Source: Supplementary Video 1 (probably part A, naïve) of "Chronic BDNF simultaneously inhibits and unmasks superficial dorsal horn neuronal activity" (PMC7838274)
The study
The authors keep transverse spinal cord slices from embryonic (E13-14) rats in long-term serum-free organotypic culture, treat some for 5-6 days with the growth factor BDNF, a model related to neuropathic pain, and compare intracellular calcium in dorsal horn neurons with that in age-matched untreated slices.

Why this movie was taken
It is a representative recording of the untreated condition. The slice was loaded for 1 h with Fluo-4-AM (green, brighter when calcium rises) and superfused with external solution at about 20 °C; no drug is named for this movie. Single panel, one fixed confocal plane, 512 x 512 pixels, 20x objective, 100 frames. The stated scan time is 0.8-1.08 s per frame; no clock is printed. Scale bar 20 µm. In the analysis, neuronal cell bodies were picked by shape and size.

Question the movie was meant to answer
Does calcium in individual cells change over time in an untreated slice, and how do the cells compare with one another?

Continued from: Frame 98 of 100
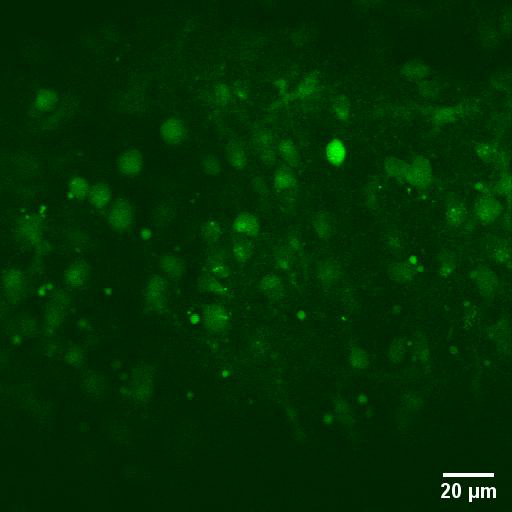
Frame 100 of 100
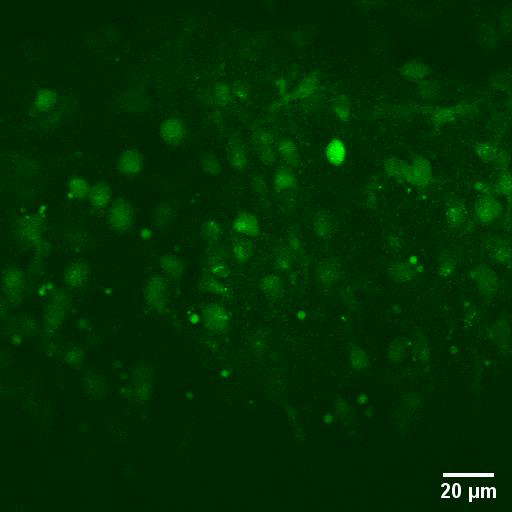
The recording ends with one more shared burst. In the next scan the cells read before its onset rise, about ten somata in all: the oval cell that had accompanied the edge cell and the dim soma near the edge cell by about 26%, the round soma by 17%, and one fused cell by 12%. By the final scan several are already emptying. The large central soma gains about 9% and falls again.

Over about 80-107 s, then, this untreated network repeatedly loads itself with calcium. More than twenty brief bursts recur at irregular intervals of roughly 1-6 s, each recruiting from a few to about 24 of some 70 measurable somata together with the neuropil. Their near-simultaneous onset points to spikes and fast synaptic connections, though no drug was applied to prove it. In the first half, a smaller set including the edge cell added two sustained rises of several seconds that did not return. About two fifths of the somata joined no burst.

The outstanding oval cell changed by only about 10%, consistent with heavy dye loading or sustained high calcium, so its brightness does not mark it as the most active cell.

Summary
Superficial dorsal horn neurons hold resting calcium low by balancing leak and synaptic or spike-driven entry against pumps and exchangers. In general, firing opens voltage-gated calcium channels, loading the soma quickly, and clearance takes seconds. Fluo-4 reports the net result, but its absolute brightness also depends on dye loading and focus.

This untreated network is spontaneously and collectively active. In roughly 80-107 s it produced more than twenty brief bursts at irregular intervals of about 1-6 s. Each recruited from a few to about 24 of some 70 measurable somata, typically by 10-40% and up to about 75% of their resting signal, with neuropil rising alongside. Because the slice is read line by line, the strong bursts appear as a sharp front; its alignment across the field puts recruitment within about 30 ms. Neuropil emptied within about a second, somata over several. The compact fragments and many non-joining cells held steady, so focus, illumination or compression do not explain this. Around frames 18-28 and 31-41 a smaller set, led by one cell at the edge of the group, also made two sustained rises of several seconds, together with an oval cell about 140 µm away.

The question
Yes. Calcium changes repeatedly in individual cells, and many change together. About half of the measured somata joined at least four bursts, about a quarter joined eight or more, and about two fifths joined none. Membership varies: the round soma near the upper central cells answers most bursts, the dim soma beside the bright fragment only some, and the two cells of the fused pair behave differently. Frames 4, 18, 41, 45, 58, 89 and 93 show bursts; frames 15-16 and 86-87 show rest. A non-ratiometric dye cannot turn brightness differences between cells into concentrations. In the companion recording, presumably the treated slice, bursts were somewhat fewer but larger and more synchronous; one slice of each, with different fields and dye loading, cannot establish an effect of BDNF.

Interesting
The bursts are probably produced by synaptically connected interneurons, since recruitment is faster than a glial wave. In acute mouse slices dorsal horn neurons also fire population bursts of about 200 ms at irregular intervals (PMC11271371), and picrotoxin disrupts them (PMC9539274). I am confident of the synchrony, less of its cause. Tetrodotoxin, glutamate and GBZ- or picrotoxin-sensitive receptor blockers, and faster imaging would test it.

The edge cell and its partners made two joint sustained rises and then no third large one for about 50 s or more, while other cells kept bursting. A barrage of spikes, perhaps prolonged by store release, could cause them; patch recording would tell. A small speckled cell near the dim soma instead changes slowly, and a structure at the edge of the field steps up at frames 26-27 and stays up. Either may be glial, but movement into focus is possible; z-stacks and cell markers would help.

The outstanding oval cell stays bright and changes by only about 10%. It may be injured with raised calcium, or simply heavily loaded; I cannot choose. A ratiometric or lifetime calcium measurement, a viability dye and a depolarising potassium challenge would help.

